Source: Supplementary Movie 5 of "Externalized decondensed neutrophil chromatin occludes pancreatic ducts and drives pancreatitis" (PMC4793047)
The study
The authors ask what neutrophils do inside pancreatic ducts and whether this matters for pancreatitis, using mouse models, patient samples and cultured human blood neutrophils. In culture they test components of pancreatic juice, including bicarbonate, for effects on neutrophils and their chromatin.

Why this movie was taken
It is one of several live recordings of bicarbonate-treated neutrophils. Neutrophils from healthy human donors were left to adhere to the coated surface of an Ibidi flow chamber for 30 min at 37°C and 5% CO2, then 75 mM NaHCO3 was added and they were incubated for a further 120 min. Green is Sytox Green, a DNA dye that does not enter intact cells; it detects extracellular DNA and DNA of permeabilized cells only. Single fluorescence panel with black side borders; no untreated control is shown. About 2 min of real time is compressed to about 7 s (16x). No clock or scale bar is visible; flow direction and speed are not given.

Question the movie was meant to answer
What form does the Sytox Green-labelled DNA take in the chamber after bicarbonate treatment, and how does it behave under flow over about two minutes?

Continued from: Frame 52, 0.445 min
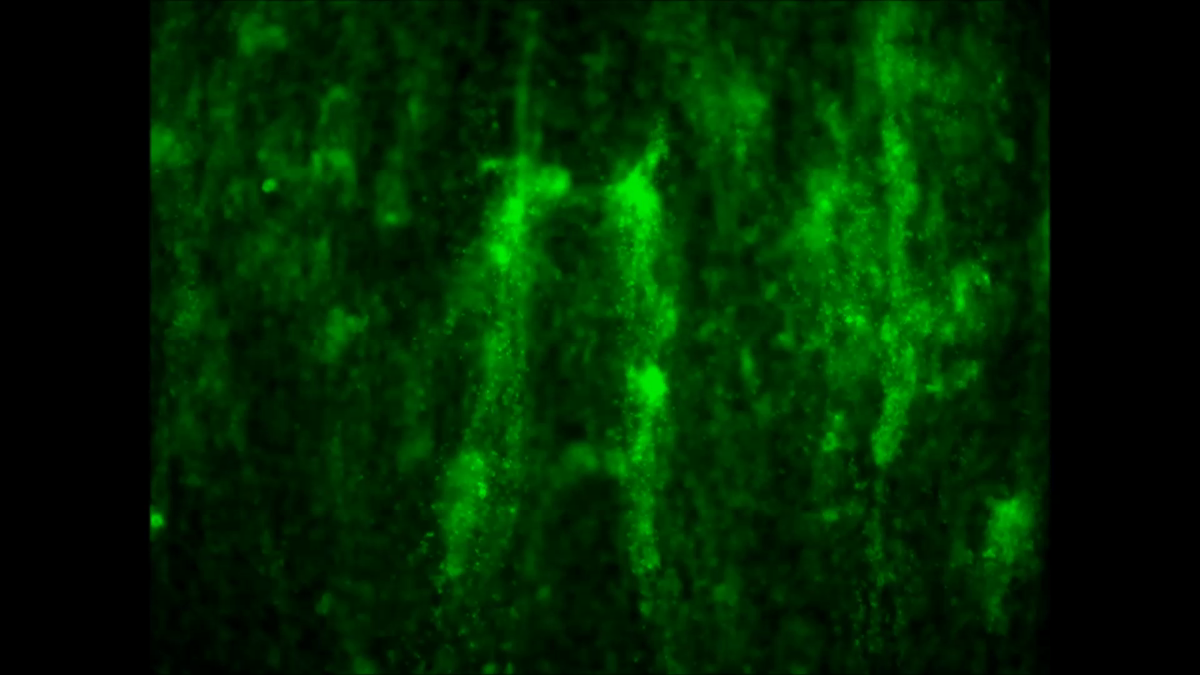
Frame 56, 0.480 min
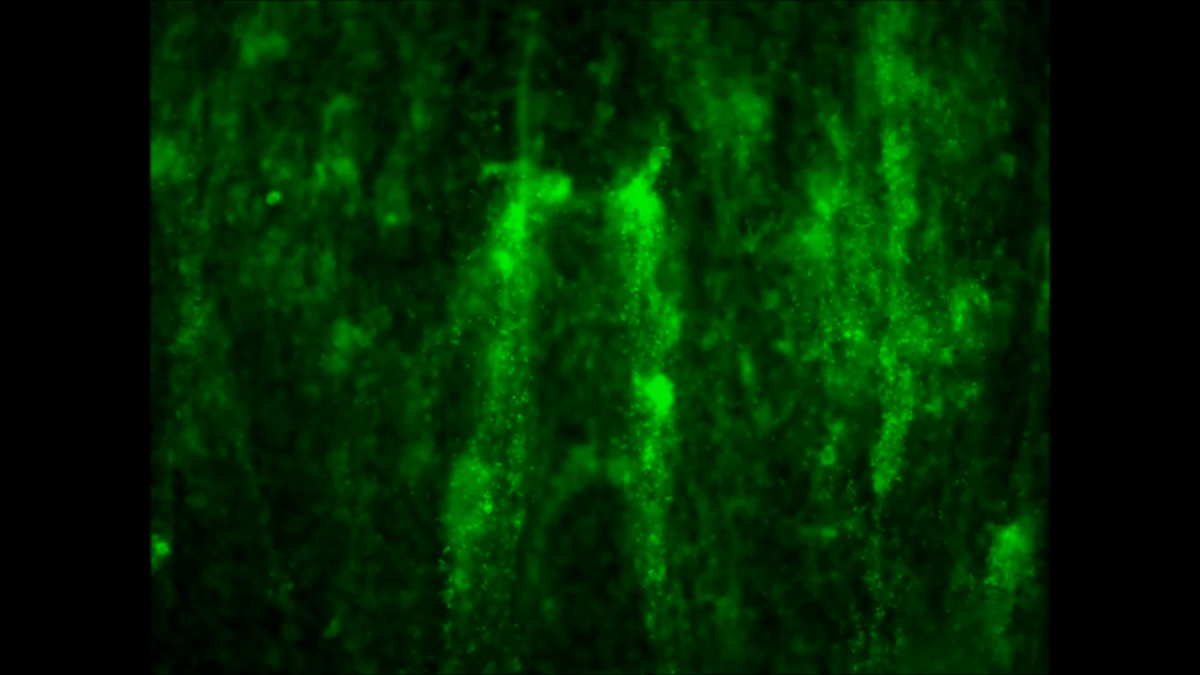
The extracellular DNA keeps extending downstream, but the stretch slows toward the end. The band heads and the ragged mass's upstream clump shift only slightly. The ring-shaped clump travels roughly twice as far, and the mass's tail and the dense clump beyond it move farthest, so the distance between probable anchors and free ends still grows. Under sustained drag, a tethered chromatin network would creep like this, entangled fibres sliding until tension balances the pull; fading flow would also slow it.

The mass's tail narrows to a point above a thin, speckled thread, probably a DNA bundle drawn out under tension, although sharper focus makes the specks clearer. The second band's lower part swings back away from the first, so its earlier inward swing was reversible rather than a progressive contraction.

The arch between the bands becomes clearer. The patch at its crest scarcely advances while the patch beside the second band moves with that band, so the two probably have different attachments or heights. The wisp does not return. No large aggregate breaks free.

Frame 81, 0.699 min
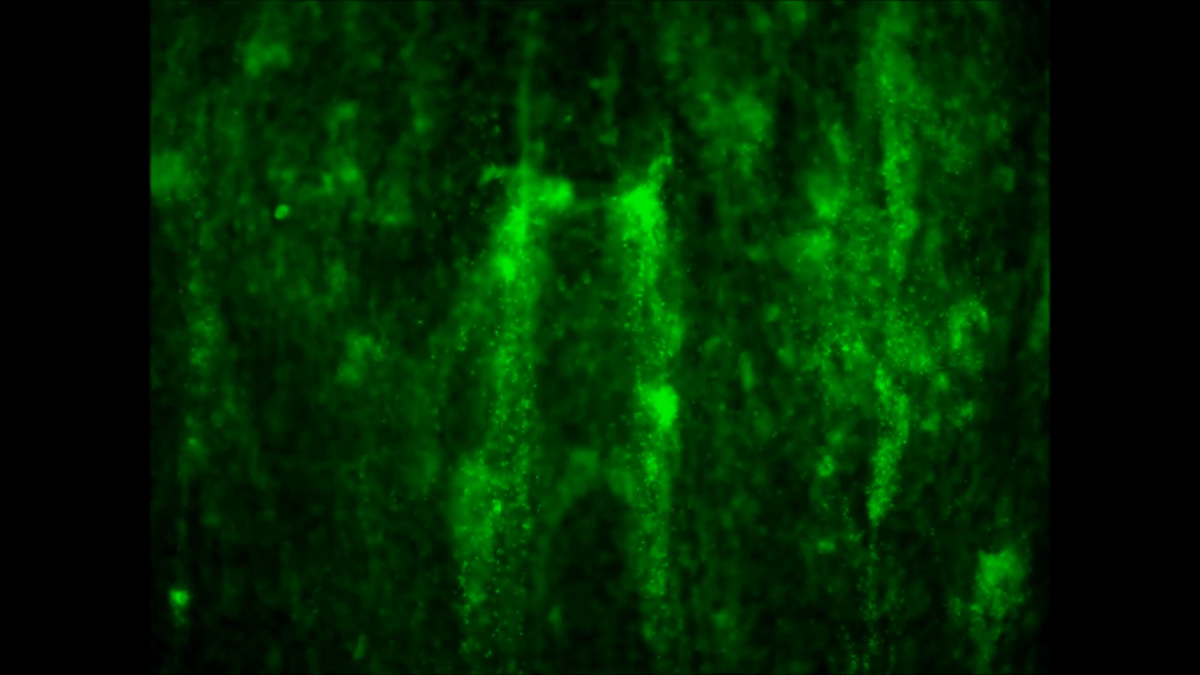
The extracellular DNA is creeping under continued drag, with no recoil over these 13 seconds. The band heads barely shift, the second band's clump and the ring-shaped clump move modestly downstream, and the mass's tail advances more than twice as far as the ring beside it. The tail slows toward the end, as entangled chromatin fibres would when rising tension begins to balance the pull. Its upper part also lags the tip, so it probably still lengthens.

A compact clump far outside the first band behaves differently: it keeps a nearly steady pace for most of the interval and travels farthest. A faint strand behind it could be a long, yielding tether, but it may instead be sliding free. Aggregates flanking both bands also drift inward as they descend, probably because the flow converges or side strands draw them together; chamber drift would not move opposite sides toward each other.

The patch at the crest of the arch stays almost in place, while the patch beside the second band descends with that band. The arch is therefore probably not one rigid bridge, and its crest responds little to the drag.

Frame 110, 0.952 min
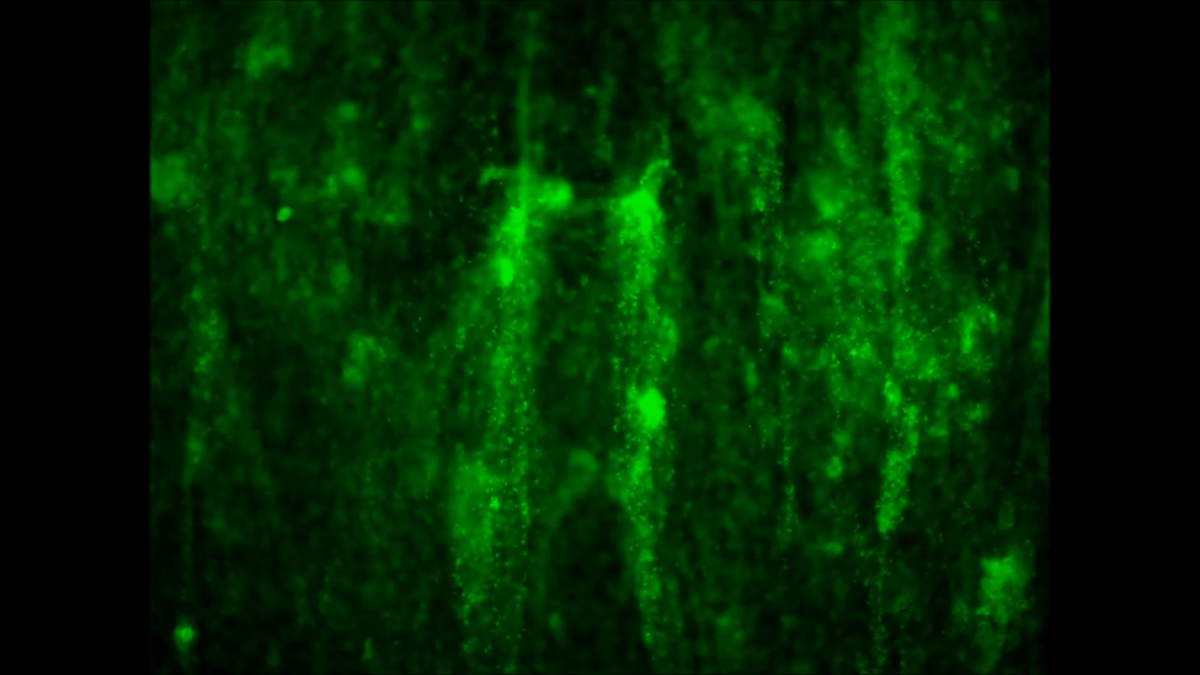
A new strand of extracellular DNA comes in from upstream and lodges between the second band and the ragged mass. Its first pieces rush in at about 0.70 min, a speckled thread is there by 0.74 min, and it then slides ever more slowly until it nearly stops by 0.95 min. Its foot slows first while the upper part still advances, so the thread bunches up. Adhesive, histone-bearing chromatin caught at its leading end, on the surface or on neighbouring DNA, would behave this way, so existing aggregates may gather material carried by flow.

As it settles, the second band's clump and lower part swing toward the first band, while the mass's tail and ring-shaped clump move the other way. The strand and the flow around it probably push these compliant neighbours apart; chamber drift could not move them oppositely.

The band heads hold and the tail creeps slightly downstream. The compact clump outside the first band travels far again but at a falling pace, slowing alongside the thread, so a gently weakening flow may contribute to both; a tightening tether would also slow the clump. No recoil follows.

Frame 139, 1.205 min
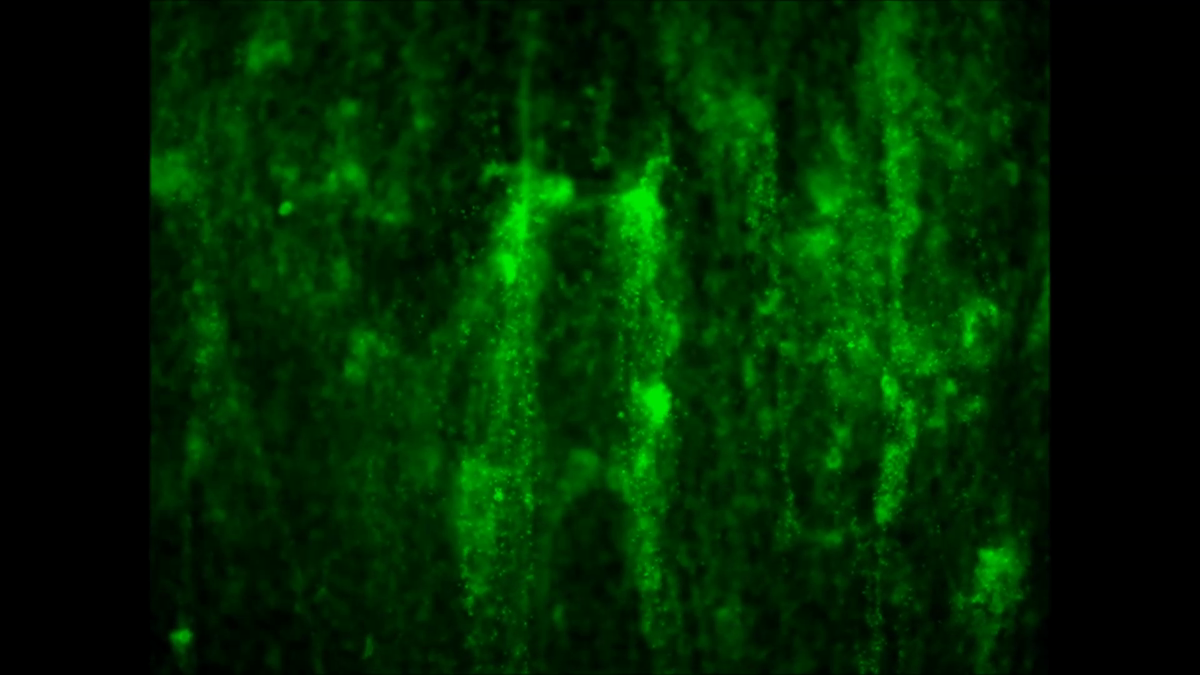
The extracellular DNA recoils slowly again, now as a more interconnected network. The band heads and several neighbours retreat slightly upstream together, which may be chamber drift, but the mass's tail and the first band's lower part move about twice as far. Easing drag would let stretched chromatin shorten this way. Reversed flow is unlikely: at about 1.18 to 1.20 min a blurred DNA fragment shoots downstream between the bands, crossing half the field in about a second, probably higher in the chamber where the current is faster. Most of the tail's length remains, so some of the extension is probably lasting creep.

A faint strand becomes clear, running from the foot of the newly lodged thread through a small clump, already present, toward the mass's tail. It bows downstream, as a flexible fibre held at both ends would in flow. Sharper focus may only reveal it, but it supports DNA joining neighbouring aggregates. The second band's clump and the mass's tail also swing back toward each other, so part of the earlier separation was reversible.

The compact clump outside the first band barely advances now, favouring a tether drawn taut or weaker flow over free sliding.

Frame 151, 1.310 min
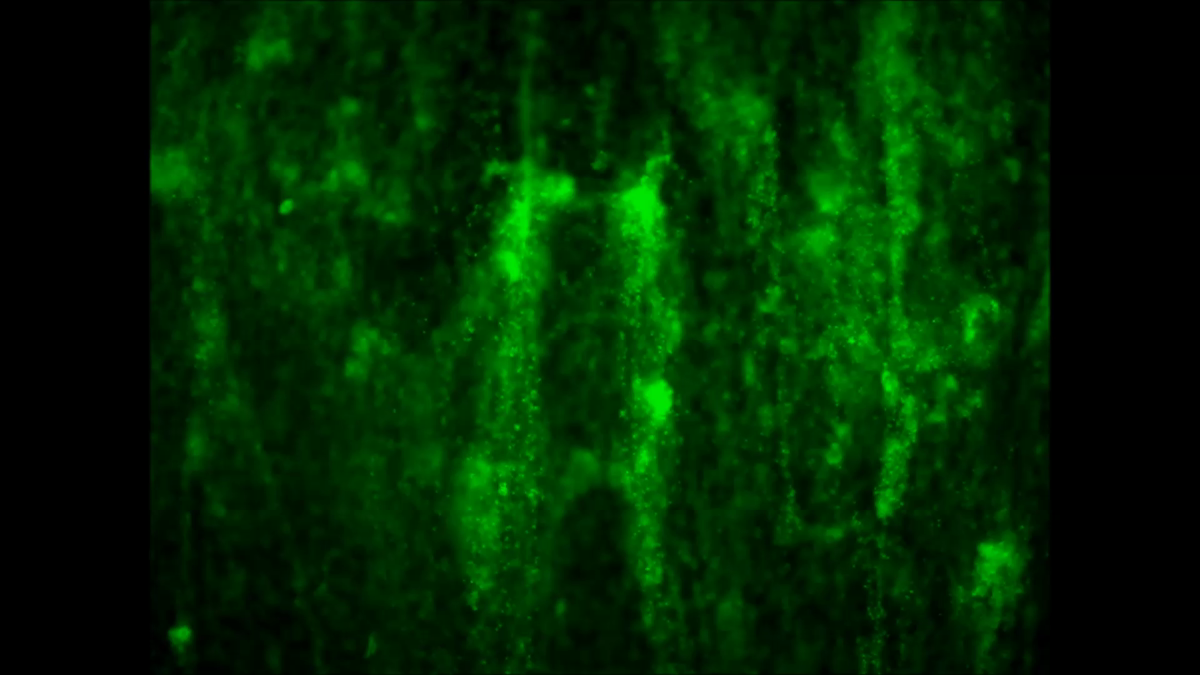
The extracellular DNA network has almost come to rest, with only a faint continuation of the slow recoil over these six seconds. The band heads and the patch at the crest of the arch stay essentially in place, while the tip of the ragged mass, the ring-shaped clump, the dense clump beyond and the first band's lower part edge a little way upstream. These shifts are small, but they are again largest in parts far from the probable anchors, as expected if drag is low near the surface and entangled chromatin is relaxing the last of its tension.

The strand between the lodged thread and the mass's tail remains connected and perhaps sags slightly less, consistent with a weaker pull, although a slight focus change also alters its outline. The compact clump outside the first band no longer advances, which further favours weaker flow or a taut tether over free sliding. The tail stays long, so much of its earlier extension is probably lasting creep.

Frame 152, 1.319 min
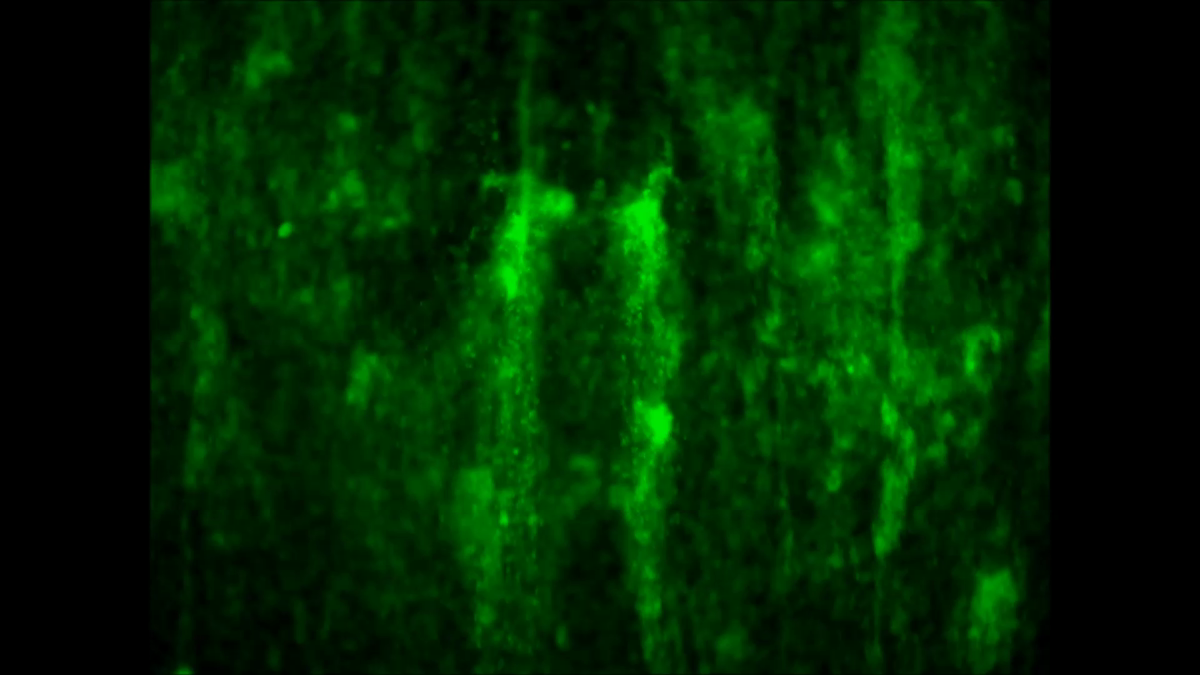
The extracellular DNA is stretched again by a third abrupt pull downstream, ending the near-rest of the previous interval. In about half a second the band heads shift a short way, the second band's clump about twice as far, the ring-shaped clump slightly farther still, and the mass's tail and the dense clump beyond it about two and a half times as far as the heads. This gradient fits renewed drag on a tethered, compliant chromatin network better than chamber drift. Its repetition suggests that the main anchors survive each surge.

The compact clump outside the first band also lurches downstream after having stalled, so weak flow, rather than a fully taut tether, probably stopped it earlier.

The lodged thread is carried along about as far as the ring-shaped clump and stays in one piece, so it now behaves as part of the network. The strand joining it to the mass's tail blurs with the motion, but the small clump along it is still visible and moves with its neighbours, so nothing shows that the link broke. The crest of the arch barely moves, while the patch beside the second band goes with that band. No large aggregate detaches.

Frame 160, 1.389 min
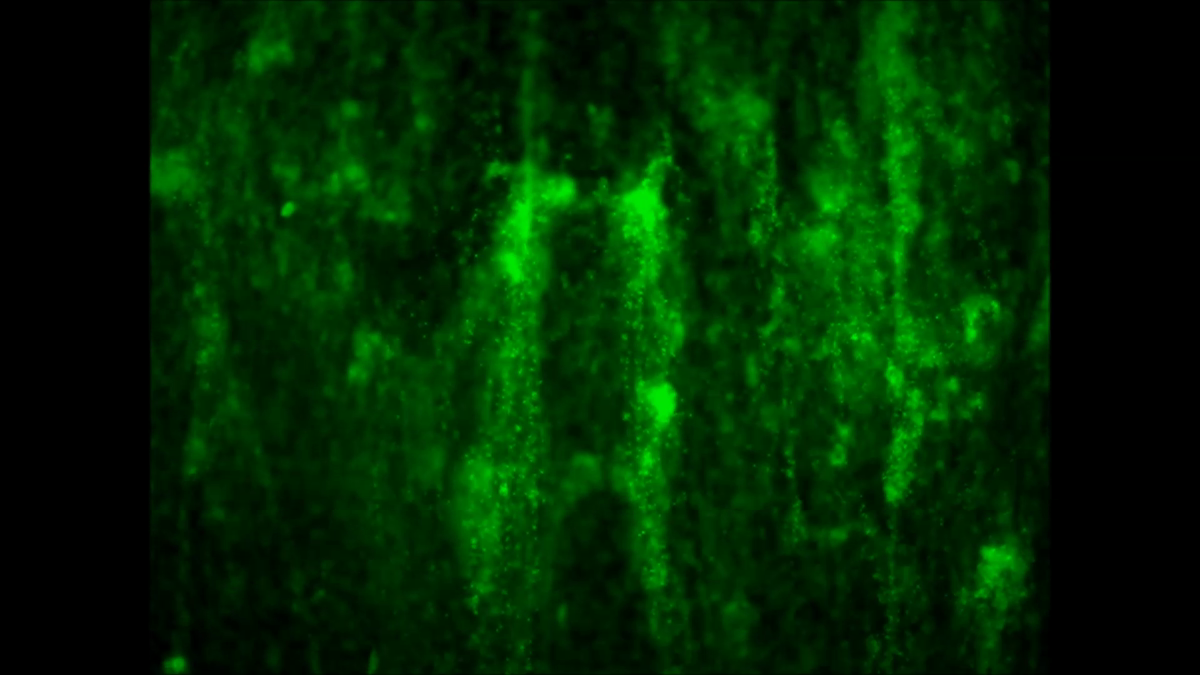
The extracellular DNA recoils for the third time, after the last pull runs on briefly to 1.328 min. From then on the band heads and the ragged mass's upstream clump retreat least. The second band's clump and the ring-shaped clump move about twice as far, and the mass's tail travels nearly four times as far as the heads and itself shortens. Easing drag would let tensioned, entangled chromatin contract this way. The tail retreats fastest at about 1.35 to 1.36 min and then slows a little, again as a viscoelastic network would.

The strand running from the lodged thread toward the mass's tail is sharp again, intact and moving upstream with its neighbours, so it survived the pull. The lodged thread also springs back, its foot most of all, which shows that it is held elastically rather than merely resting in the current. A compact clump far outside the first band slips out of view downstream and then returns, which argues for an elastic tether rather than free sliding, unless flow briefly reversed. The crest of the arch scarcely recoils, although the patch beside the second band retreats with it. No large aggregate detaches.

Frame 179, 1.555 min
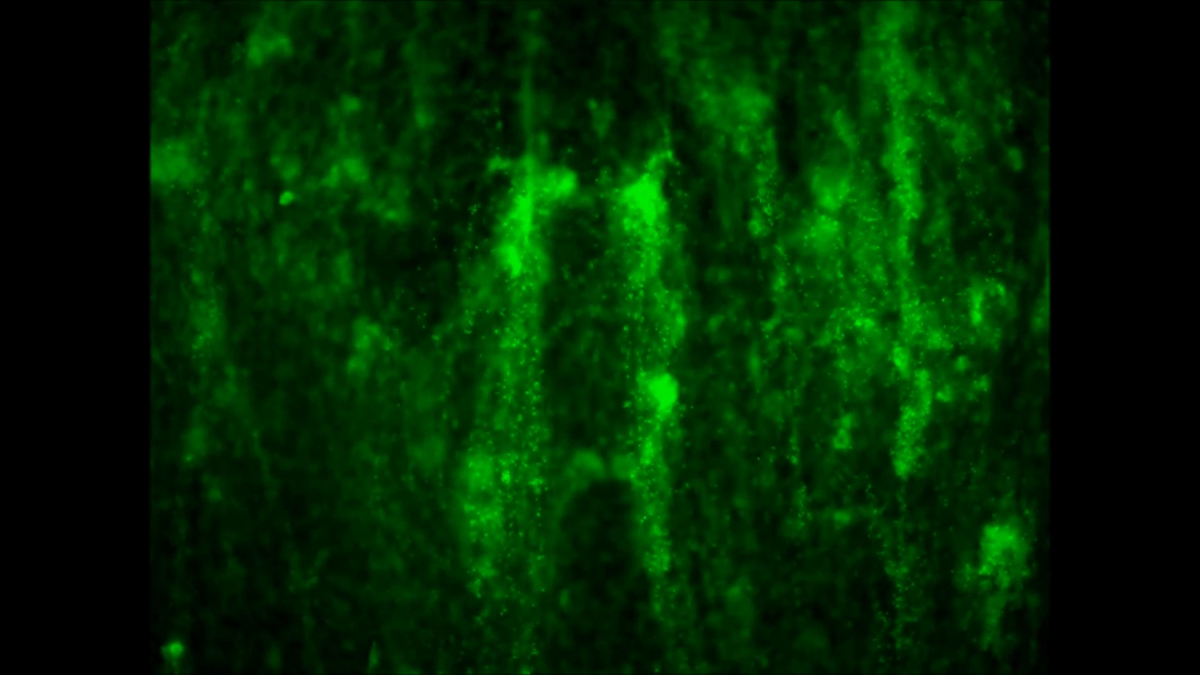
The extracellular DNA's third recoil slows almost to rest. The ragged mass's tail makes about half of its upstream retreat in the first second or two and most of the rest by about 1.47 min, then barely creeps. That decelerating course is what a stretched, entangled chromatin network should show as its tension drains against fluid resistance, although gradually fading flow would look similar. Reversed flow would not fit: at about 1.41 to 1.44 min a faint DNA fragment slips downstream along the inner side of the first band. The mass's tail again retreats farthest, several times more than the band heads, with the dense clump beyond it close behind and the second band's clump and ring-shaped clump moving less.

The speckled thread below the tail widens and looks looser, probably because its fibres slacken as the pull eases. The tail also swings slightly away from the second band, yet the strand to the lodged thread stays visible, so that link is probably compliant.

The patch beside the second band has drawn back level with the crest of the arch, so the arch now seems to meet the band; an attachment there is possible but not shown. No aggregate detaches.

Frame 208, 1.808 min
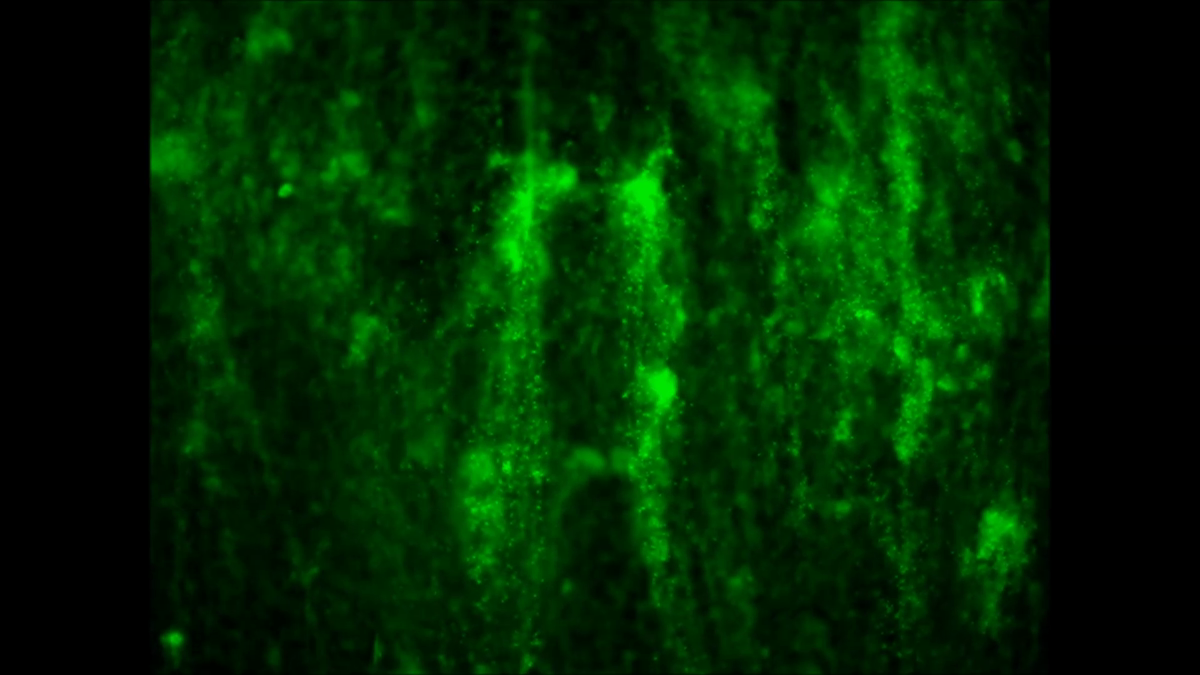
The extracellular DNA keeps creeping upstream for these 15 seconds at a slow, nearly even pace, with no new pull. The band heads and the crest of the arch shift only slightly, the ring-shaped clump somewhat more, while the mass's tail and the dense clump beyond it retreat farthest, about three times as far as the heads. Drift of the chamber could supply the small shared part, but not this gradient.

Loose DNA meanwhile moves the other way. At about 1.69 min a fragment enters from upstream and slides down the outer flank of the ragged mass, slowing as it goes. The flow therefore still runs from heads to tails while the tethered network shortens, which argues against backflow.

A slow phase after quick shortening suggests more than one relaxation time: stretched fibres probably contract first, then entangled chromatin rearranges against its own internal friction. Slowly fading flow could look the same. The compact clump outside the first band also moves upstream, supporting an elastic tether over free sliding. The strand to the lodged thread travels with its neighbours but looks fainter, perhaps from focus. No aggregate detaches.

